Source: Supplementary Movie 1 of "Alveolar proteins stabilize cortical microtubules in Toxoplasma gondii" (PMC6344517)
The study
The authors examine the GAPM family, multi-pass membrane proteins of the alveoli, the flattened membrane sacs beneath the plasma membrane of this single-celled parasite. The alveoli, their supporting protein network and the underlying microtubules together are called the inner membrane complex (IMC). They tag GAPM proteins to see where they lie, and deplete some to test what they do.

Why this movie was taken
It is part of the basic description of where the tagged proteins are found. Living tachyzoites carry GAPM1a tagged with YFP at its own gene; no treatment is mentioned. The single greyscale channel is the YFP signal (the movie description and figure legend say GAPM1a-YFP; one passage of the text says GAPM3-YFP). Each frame is a projection of a z-stack taken by live 3D structured illumination microscopy, every 7 min; the printed clock runs from 0 to 217 min. Scale bar 5 µm.

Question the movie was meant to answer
How is the tagged protein distributed in living parasites, and does its pattern change or stay the same over time?

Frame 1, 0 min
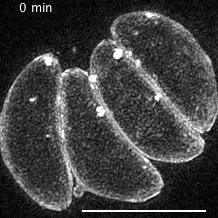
These are four *Toxoplasma* tachyzoites packed side by side, probably sisters from two rounds of division inside one host-cell vacuole, though neither host nor vacuole membrane is labelled. Each parasite is encased by the IMC: flattened alveolar sacs beneath the plasma membrane, a filament-like protein network on their inner face, and microtubules running back from the apical end. From other work, this cortex maintains the cell's shape, anchors the gliding motor and is the template for division, in which two daughters build new IMC inside the mother. GAPM1a spans the alveolar membranes several times, so it could link the sacs to the layers below. The movie asks whether its pattern is fixed or remodels.

At this moment the parasites look like interphase cells with complete pellicles. GAPM1a-YFP outlines each one continuously, with little signal inside, and appears strongest where neighbouring cortices press together and their signals add. No paired daughter scaffolds are visible inside any mother. The bright puncta, most of them near the cortex or toward one end, could be protein in secretory traffic, turnover compartments or local aggregates; one frame cannot tell. A small labelled loop hangs from the second parasite's cortex near the end of its left-hand neighbour. It could be alveolar membrane left from an earlier division, or a small outpocketing of the pellicle. Material left from division would suggest that these ends are basal, but another alveolar protein, GAP40, does not stay in the residual body after division (PMC4134349), so that reading is weak.

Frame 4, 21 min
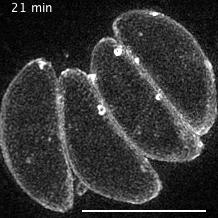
The parasites keep their cortex essentially unchanged for 21 min: GAPM1a-YFP still traces each whole outline, and no daughter scaffolds appear inside. The leftmost parasite tips one end slightly away from its neighbour without its cortical label breaking up, as expected if the protein is held in a cohesive pellicle. Stable coverage does not show that individual molecules stay put, since they could exchange without altering the pattern.

The large labelled bodies beside shared cortices stay near the same sites and at times resolve into rings about 0.4 µm across, which favours GAPM1a in the membrane of a vesicle-like compartment over a solid aggregate, though SIM reconstruction can hollow out bright spots. A compact body on the rightmost parasite's free cortex also keeps its place, so such sites are not confined to cell contacts.

Fainter internal puncta behave in two ways. Some disappear or turn up elsewhere between time points and are probably mobile vesicles, carrying new protein outward or old protein to degradation. Others persist, including one inside the rightmost parasite and a small one near the leftmost parasite's shared cortex, so not all internal label is in transit.

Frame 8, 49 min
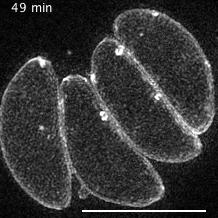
The parasites still appear to be between rounds of division: through 42 min each keeps a continuous GAPM1a-YFP cortex, and no daughter scaffolds have begun inside any of them. Their small shifts against one another look like passive jostling, with no sign of gliding or growth. The labelled loop on the second parasite's cortex also persists, as expected of a stable membrane feature.

The image labelled 49 min is the 28-min image shown again with a tiny offset, so it adds no new time point, and the apparent return of the leftmost parasite's bright internal spot is not evidence of trafficking.

The turnover is in the labelled bodies. One beside the cortex shared by the right-hand pair, present from 0 to 21 min, is missing by 28 min and stays missing to 42 min; it moved, merged or left focus. The body at the junction of the two middle parasites fades at 35 min and is back at 42 min, too fast to tell focus from movement. The larger bodies hold their places, so they are probably tethered to the pellicle. The one in the second parasite from the left changes from a ring to a two-lobed form, perhaps two adjoining vesicles or one compartment turning, though SIM reconstruction may contribute.

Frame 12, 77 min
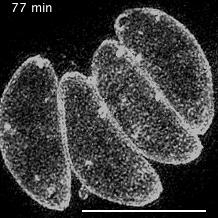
The parasites still maintain complete, interphase-type pellicles: at 70 and 77 min GAPM1a-YFP follows every outline, and no convincing paired daughter scaffolds have formed. The images labelled 56 and 63 min re-show those at 35 and 42 min, so they say nothing new about the cells, including about whether internal spots or vesicle forms changed after 42 min. New evidence resumes at 70 min. The apparent surge in cortical and internal label from then is probably not new synthesis, because all four cells change at once and the signal is clipped at a uniform grey, pointing to altered display scaling or processing.

The large bodies remain at their cortical sites, including those beside both right-hand shared cortices, supporting tethering to the pellicle, though clipping hides their lumens. A body again lies at the site on the right-hand pair's contact that was vacated at 28 min, so this is a reused or refocused site and need not be a new one. The second parasite now contains an internal body, seen at 70 and 77 min but undetectable up to 42 min. It may have been delivered there, or have come into the sampled depth; stretched contrast alone would not create it.

A small hook or ring appears at the rightmost parasite's presumed apical end at 70 and 77 min. It could be a vesicle, or the gap where the alveoli stop short of the apex, seen obliquely.

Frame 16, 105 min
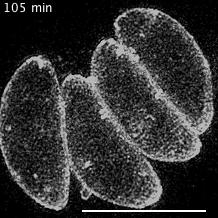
The parasites hold their interphase architecture: GAPM1a-YFP still outlines all four without a gap, and no paired daughter scaffolds are evident. At 105 min the third parasite from the left contains a short curved thread and faint arcs, but these are single-time-point features near the noise and not yet evidence of budding.

The large bodies stay at their shared cortices, including the one that returned to the right-hand pair's contact at 70 min. At 98 min the body between the two middle parasites again shows a dark centre, consistent with a vesicle.

The images labelled 84 and 91 min are one image shown twice, so they count as a single time point. The second parasite's internal body is absent in it and is back at the same place by 98 min. This weakens my earlier reading of such losses as trafficking: some puncta probably just drift out of the sampled depth. The hook at the rightmost parasite's presumed apical end behaves alike, missing in the 84/91 image, visible again at 98 min and lost at 105 min. Small changes in tilt or focus could explain that, so it may be a lasting apical feature, either a vesicle or the apical gap, but it remains too faint to decide.

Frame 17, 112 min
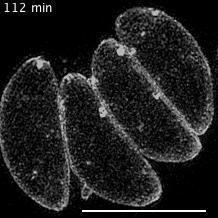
The parasites keep a complete interphase pellicle, and GAPM1a-YFP is again a thin, continuous line around all four. The broad, heavy cortex and grainy interior at 105 min recede in every cell together, too uniformly for protein loss within 7 min, so display scaling or reconstruction quality probably changed.

The third parasite's curved thread and arcs do not develop into paired daughter scaffolds. Only a faint hook remains near there, which weakens the case for budding, since growing daughter IMCs should enlarge and persist.

The large bodies hold their cortical sites. The pair near the presumed apical ends of the right-hand parasites now separates into two compact bodies, while those farther along the shared cortices show dark interiors, again consistent with vesicles. The body at the junction of the two middle parasites also shows a dark centre. The body on the rightmost parasite's free cortex stands out again at the site it has held since the start, having been merged into the heavily displayed cortex from 70 to 105 min; it is a long-lived site. The second parasite's internal body is now only a faint dot.

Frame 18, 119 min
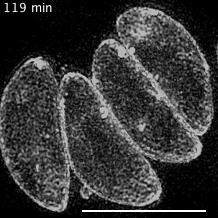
The parasites keep the same closed, interphase-type pellicle, with GAPM1a-YFP lining all four and no paired daughter scaffolds. Cortex and interior brighten together in every cell, again more like altered scaling or reconstruction than new protein. The hazy patch near the rightmost parasite's presumed apical end, where there was one punctum, is probably pellicle caught face-on, though a local membrane pool is possible.

The large bodies stay at their cortical sites while changing form. The one between the middle parasites goes from a pitted ring to a curl, and the one on the right-hand contact gains an extension along the cortex, with a smaller body now distinct across the contact. Vesicles turning, deforming or clustering would fit, but noise could reshape them too.

The third parasite's hook is now a compact spot in place, more like a vesicle than a bud. Fine stripes parallel to its rounded end look like SIM ringing, which may also explain the arcs at 105 min.

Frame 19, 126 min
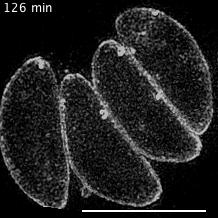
The parasites keep their interphase pellicle: GAPM1a-YFP lines each of them without a visible break, and no paired daughter scaffolds appear. The cortex thins and the interior darkens in all four together, reversing the change at 119 min, so this is again more likely altered scaling or reconstruction than protein loss. The stripes inside the third parasite's rounded end fade too, supporting the artefact reading. Its internal spot shrinks to a faint trace, which further weakens the case for budding.

The large bodies stay at their cortical sites. The one between the middle parasites keeps a dark lumen with an adjoining lobe, and small rings line the left-hand pair's contact, both consistent with clustered vesicles. The right-hand contact body is compact again, so its extension was transient or noise. The rightmost parasite's free-cortex body is distinct once more, suggesting it persisted within the brighter cortex at 119 min. That cell's hazy patch recedes to a short streak, giving little support for a stable membrane pool.

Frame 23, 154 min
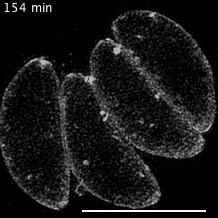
The parasites keep their interphase-type pellicle, with GAPM1a-YFP still around all four. The cortical line widens into a grainy band, especially at the third parasite's presumed basal end. This is probably sloping pellicle entering a shifted sampled depth, since all the cells change together; the general brightening at 140 min again reverses.

At 133 min the body where the two middle parasites meet near their presumed apical ends is back, and it stays through 154 min with a dark centre at some time points. It had been present at most earlier time points and was lost from view at 126 min, so this is an old site returning to view and need not be a new delivery. The small rings at the left-hand contact are lost by 133 min. The older body between the middle parasites goes from ring to two-lobed, as a vesicle turning or opening might.

Discrete spots also appear away from the outlines, some recurring at one place, such as the second parasite's internal body and a spot inside the rightmost parasite that has been there since the start. If depth shifted, they may lie against the upper or lower pellicle instead of deep inside. The third parasite's two spots, about 0.45 µm apart at 147 and 154 min, could suggest very early buds, but they show no growth or cup shape.

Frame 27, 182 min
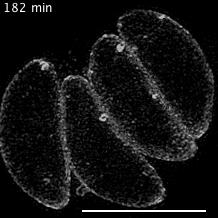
The parasites keep their interphase-type pellicle while shifting as units: the right-hand pair pivots by about 3° between 168 and 175 min and nearly 5° by 182 min, while the left-hand pair hardly turns. This brings the third parasite's presumed basal end closer to the second's and lengthens their contact. GAPM1a-YFP stays continuous around all four, so the labelled cortex moves as a cohesive shell. Passive repacking is the likeliest cause.

The third parasite's two internal spots dwindle to a faint dot without forming cups, making early budding unlikely. The second parasite's internal body again fades and reappears near one place, as expected of something at the edge of the sampled depth.

The long-lived body between the middle parasites returns from two-lobed to a ring with a clear lumen, and those near the presumed apical ends of the leftmost and third parasites look hollow too, supporting vesicles. The body at the junction of the middle pair is smaller from 161 min but still distinct at 175 min, when it moves with the third parasite's cortex as the pair pivots, so it is probably held on that cell's pellicle. By 182 min only a small dot remains, either because it left focus or because it shrank.

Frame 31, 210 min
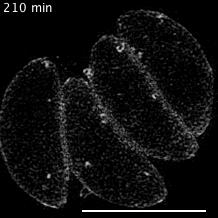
The parasites remain in an interphase-type state: GAPM1a-YFP still follows all four pellicles, and no paired daughter scaffolds appear. In other work, daughters labelled by the alveolar protein GAP40 stay inside the mother for about 3-3.5 h of a roughly 7 h cycle (PMC4134349). Some 3.5 h without a bud in any of four parasites is therefore possible, but it takes up nearly the whole non-budding part of a cycle, so these cells may be cycling slowly, perhaps from light exposure. The cortex becomes more broken in every cell, and its brightness takes a further step down at 196 min in a decline that began around 147 min, probably from bleaching or a poorer reconstruction and not fragmentation of the alveoli.

A ring about 0.3 µm wide is clear by 196 min where the middle pair meet, and stays through 210 min. Because a body has occupied this site repeatedly, it probably came back into focus or opened up from the small dot. It bulges outside the third parasite's outline, so it could be an outpocketing of pellicle or a vesicle in the vacuolar space.

The older body between the middle parasites opens from ring to curl, then two lobes, without leaving its site. The second parasite's internal body brightens again from 196 min at its usual place, as a resident compartment drifting through focus would.

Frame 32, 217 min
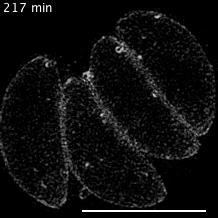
The parasites end the movie as they began, each in a closed interphase-type pellicle. GAPM1a-YFP, though dim and grainy, still traces all four, and no daughter scaffolds have appeared in 217 min. The right-hand pair has swung partly back from its earlier pivot, which suits passive jostling of stiff cells. The steady outline fits a stable alveolar component of the mature cortex. Individual molecules could still exchange, although another alveolar membrane protein, GAP40, does not recover after bleaching in mature parasites (PMC4134349); the same test would settle it for GAPM1a.

The large bodies again keep their sites while changing form. Those near the presumed apical ends of the leftmost and third parasites now resolve as a curl and a neat closed ring, strengthening the case for hollow, membrane-bound compartments over solid aggregates. The ring where the middle pair meet now sits wedged against both cells with a less distinct lumen, so it cannot be assigned to the third parasite's pellicle. The loop outside the second parasite rounds up but persists, as a flexible membrane fold or remnant would.

The second parasite's internal body stays, while the leftmost's bright internal spot disappears, through movement or loss of focus.

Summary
Four tachyzoites, probably sisters in one vacuole, keep closed interphase-type pellicles from 0 to 217 min. The alveoli, their supporting network and the underlying microtubules form a stiff cortex that, from other work, holds cell shape, anchors the gliding motor and templates daughters. GAPM1a-YFP traces this cortex around every cell. The parasites only jostle: the right-hand pair pivots by nearly 5° (mainly 168-175 min) and swings partly back by 217 min, and the labelled cortex moves with them as a cohesive shell. No paired daughter scaffolds grow. Candidate threads and spots in the third parasite (105-182 min) never form cups.

Bright bodies at the cortex are the more changeable element, shifting between compact, ring, curl and two-lobed forms near fixed sites. The junction of the middle pair, the right-hand contact and the rightmost parasite's free cortex hold bodies at both the start and the end, and bodies that vanish usually reappear at the same place, so changes in focus or contrast are a likelier explanation than repeated delivery. The second parasite's internal body is the exception: it is undetectable up to 42 min and recurs from 70 min. Swings in brightness affect all cells together, and the late dimming probably reflects bleaching or poorer reconstruction. The images at 49, 56 and 63 min re-show 28, 35 and 42 min, and 91 min re-shows 84 min, so the record holds 28 independent time points with a gap between 42 and 70 min.

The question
The movie answers the question partly. GAPM1a-YFP lies mainly along the whole parasite periphery, as expected for an alveolar protein, with additional bright bodies at or near the cortex and fewer inside. This large-scale pattern is stable: the same outlines and several of the same body sites appear at 0, 77, 154 and 217 min, despite the dim, grainy last frame. Small bodies change form or visibility, as at 119 and 154 min. The single label cannot separate alveoli from plasma membrane. The movie also cannot show molecular exchange, which needs photobleaching recovery; the alveolar protein GAP40 shows none in mature parasites (PMC4134349), but GAPM1a may differ. Nor can it show how the pattern changes during budding, which was not seen.

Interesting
1. The cortex carries hollow-looking bodies, about 0.3-0.4 µm wide, at lasting sites, clearest as a ring near the third parasite's presumed apical end at 217 min. They could be membrane stores, turnover compartments or an effect of tagging. They are unlikely to be the micropore itself, an endocytic pit in the pellicle: its K13 ring is only about 0.2 µm wide (PMC9947163) and sits in a window from which GAPM1a is excluded (PMC10105704), though a collar of extra alveolar membrane around one is possible. I am fairly confident of the sites, moderately of the lumens and unsure of identity. Correlative electron microscopy, K13 as a second label and antibody against untagged GAPM1a would test this.

2. A labelled loop persists on the second parasite's cortex near its neighbour's presumed basal end. It may be a fold of the pellicle or alveolar membrane left from division, although GAP40 does not stay in the residual body (PMC4134349). Persistence is clear; origin is a guess. Other IMC markers, a plasma membrane marker and imaging through the preceding division would help.

3. All four parasites stay unbudded together, perhaps because sisters share cell-cycle timing. Since daughters are normally visible for about 3-3.5 h of a 7 h cycle (PMC4134349), 217 min without any is close to the longest expected gap, so slowed cycling is also possible. In the study's untreated tubulin-labelled parasites (Supplementary Movie 9), internal tubulin signal builds up in most cells of one vacuole from about 126 min, as near-synchronous daughter assembly would. Confidence is low, because strain and imaging differ. Longer, gentler imaging with centrin and IMC1 markers would show whether these cells bud, and whether together.

